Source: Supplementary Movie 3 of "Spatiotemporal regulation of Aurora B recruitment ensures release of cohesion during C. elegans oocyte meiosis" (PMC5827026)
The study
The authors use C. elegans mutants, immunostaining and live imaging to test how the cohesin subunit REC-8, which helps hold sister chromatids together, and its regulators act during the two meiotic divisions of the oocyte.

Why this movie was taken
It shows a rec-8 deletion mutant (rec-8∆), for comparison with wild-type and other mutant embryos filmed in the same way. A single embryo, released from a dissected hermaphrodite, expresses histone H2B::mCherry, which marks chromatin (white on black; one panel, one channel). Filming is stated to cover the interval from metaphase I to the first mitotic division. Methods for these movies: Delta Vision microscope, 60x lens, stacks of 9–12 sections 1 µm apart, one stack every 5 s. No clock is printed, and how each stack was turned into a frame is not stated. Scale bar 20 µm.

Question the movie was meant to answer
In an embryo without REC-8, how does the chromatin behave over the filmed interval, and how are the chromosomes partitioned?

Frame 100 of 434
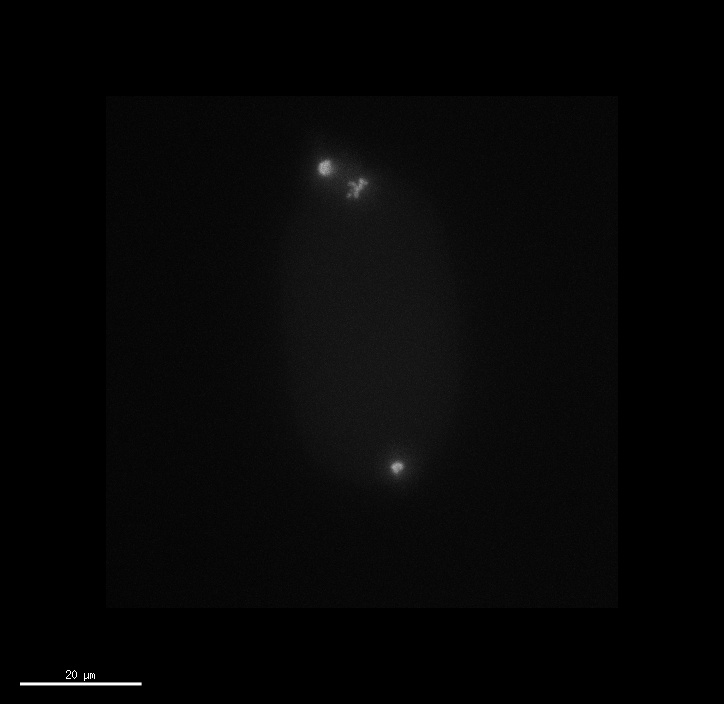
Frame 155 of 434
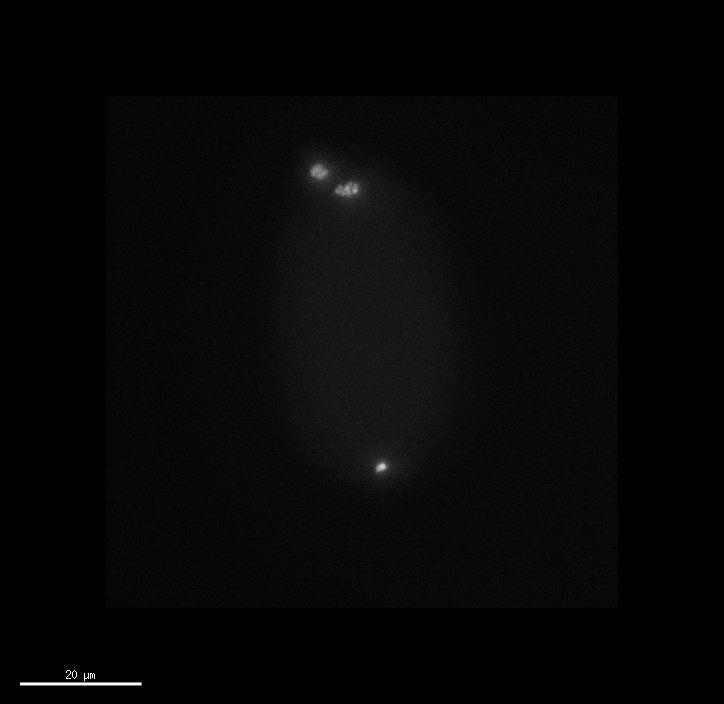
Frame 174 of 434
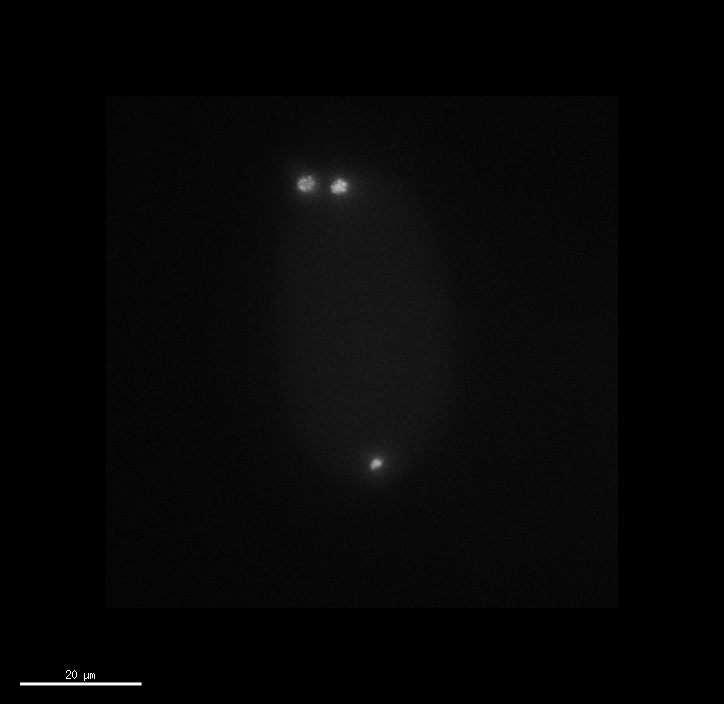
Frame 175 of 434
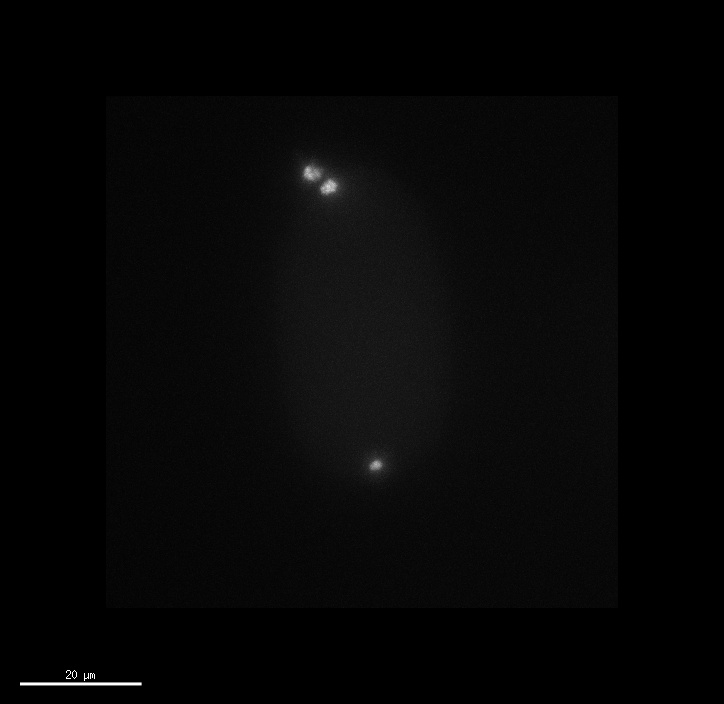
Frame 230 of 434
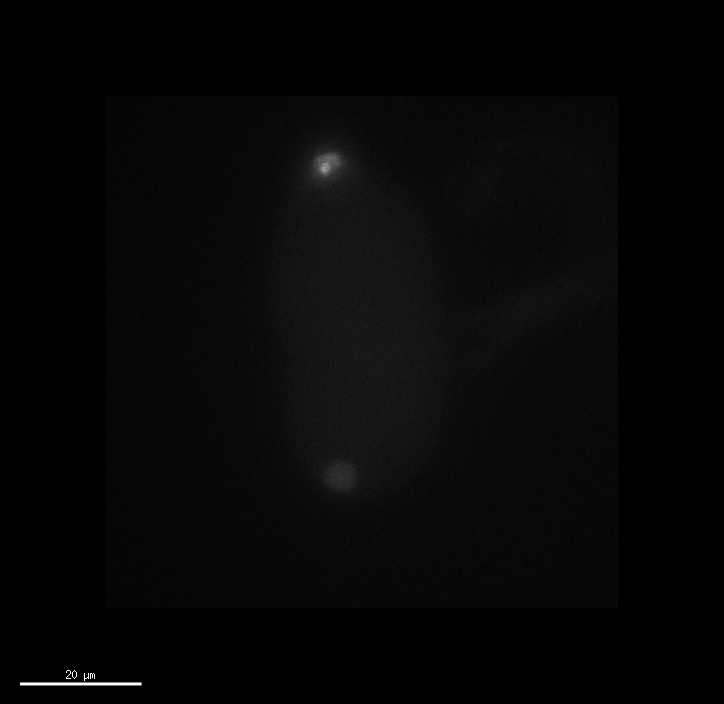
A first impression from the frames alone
The retained set scatters, gathers and becomes one pronucleus without a second partition. Seen: after anaphase I the retained set opens into a loose cluster of about 8-9 bodies, tightens to about 3 µm, then dims and smooths. No gap or lasting third body is seen, and one nucleus leaves one compact body behind. Established: without REC-8, sisters tend to part at anaphase I, and other rec-8 embryos show an apolar meiosis II microtubule mass. Inference: meiotic exit ran without second polar-body extrusion and left a diploid maternal pronucleus. This is the movie's central result and is largely expected from earlier work. The weak points are the overlaps with the polar body at frames 209-213 and about 223-240.

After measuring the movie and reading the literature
Without REC-8, egg chromosomes skip their second division
In one filmed worm egg lacking the cohesin subunit REC-8, the chromosomes kept after the first meiotic division scatter, gather and become one nucleus with no second split seen, which is what the authors say this movie shows and fits their count of one polar body in all of 31 fixed embryos.

The observation holds in the one rec-8-null embryo filmed. After the first meiotic division the chromosomes kept at the cortex open into a loose cluster at about frame 100, draw together by about 164, start to dim and swell at about 201, and become one smooth nucleus, leaving a single compact body outside.

The needed test is whether the retained chromatin halves. In the 108 resolvable frames of 92-208 it never does: ten-frame medians lie between 41 and 51 units, and after opening up its length stays at 4.3 µm or less. No third body is found. The same script sees the wild-type second division plainly: 190 units become 102 and 97 between frames 165 and 170. It also finds three bodies in rec-8AIR-2A. The htp-1Y8F embryo, where sisters are also thought to part early, shows no second split.

What could not be tested comes next. During the overlap with the polar body, about frames 208-245, the total signal falls and later returns, so nothing can be measured there. The polar body also reads brighter late in the film. A hidden late split is still unlikely, because the set is whole just beforehand and already decondensing. There is no spindle or membrane marker, and no reliable chromosome count: automatic peaks give 5-7, and '8-9 bodies' is not confirmed.

The diploid pronucleus is an inference. In 4 of 5 measured frames just before the first mitosis the maternal group holds a little over twice the paternal signal. Earlier frames give about 1 to 1.4, where touching, clipping and soluble histone confuse the measure, and no other movie gave a usable control. This is weak support.

None of it is new. The movie's caption says the nucleus decondenses without a second round of segregation. The text says sisters part at the first division and one polar body forms, and Fig. 1i scores one polar body in all of 31 fixed embryos. A later study filmed the same mutant with tubulin and found that the second spindle has no poles, shrinks on schedule and moves nothing apart (PMC9632809). Early parting of sisters was known before that (PMC4174578).

Verdict: real, correctly read, and the stated point of the movie. There is little reason to follow it up.

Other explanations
1. A second split hidden in the overlap (about 208-245), with the new set merging with the polar body: about 4%. For: total signal is not measurable there, and the polar body reads brighter later. Against: the set is whole at about 45 units in frames 200-208 and already decondensing; the polar-body reading is 23-28 at frames 292-316, soon after separation, and rises only later.
2. A second polar body outside the 9-12 µm stack: about 2%. Against: no loss of retained H2B before overlap.
3. A brief split that rejoined: about 1%. Against: no lobes and length 4.3 µm or less in frames 110-208, apart from 9 unresolved frames.
4. Light or handling damage: under 1%. Wild type and rec-8AIR-2A filmed the same way divide again; fixed rec-8-null embryos also have one polar body.

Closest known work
Nearest: PMC5827026 itself (opened), same movie and same statement.
PMC9632809 (opened in passages): rec-8(ok978) with tubulin and H2B; about 12 separated chromatids, apolar meiosis II spindle that shrinks on time, no two masses. Same result plus the mechanism.
PMC4174578 (opened in passages): rec-8 sisters held by COH-3/4 part at anaphase I, credited to Severson et al. 2009; says many mutants used give viable polyploid progeny.
Severson et al. 2009 was not found and not read.
Left as new: nothing biological; only an H2B trace and a tentative parental ratio from one embryo.

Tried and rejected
Misplaced crops, redone after measuring coordinates. A fixed-threshold count merged touching bodies. Wild-type sub-body counting missed the nucleus in 6 of 8 frames, so it is no control. Parental ratio in wild type and htp-1Y8F failed: out of focus, or box edge and polar body included; the later pictures of wild type, rec-8AIR-2A and htp-1Y8F were looked at but give no usable ratio. The small aperture of a check under-reads the scattered set (10-15 units at frames 104-128) because it cuts it off; the full-mask series replaces it. The streaks at frames 278-287 were considered as extra bodies and set aside, since one body returns at the refocus. My first report's 'by eye 7-9' bodies and 'about 4 µm' are withdrawn.

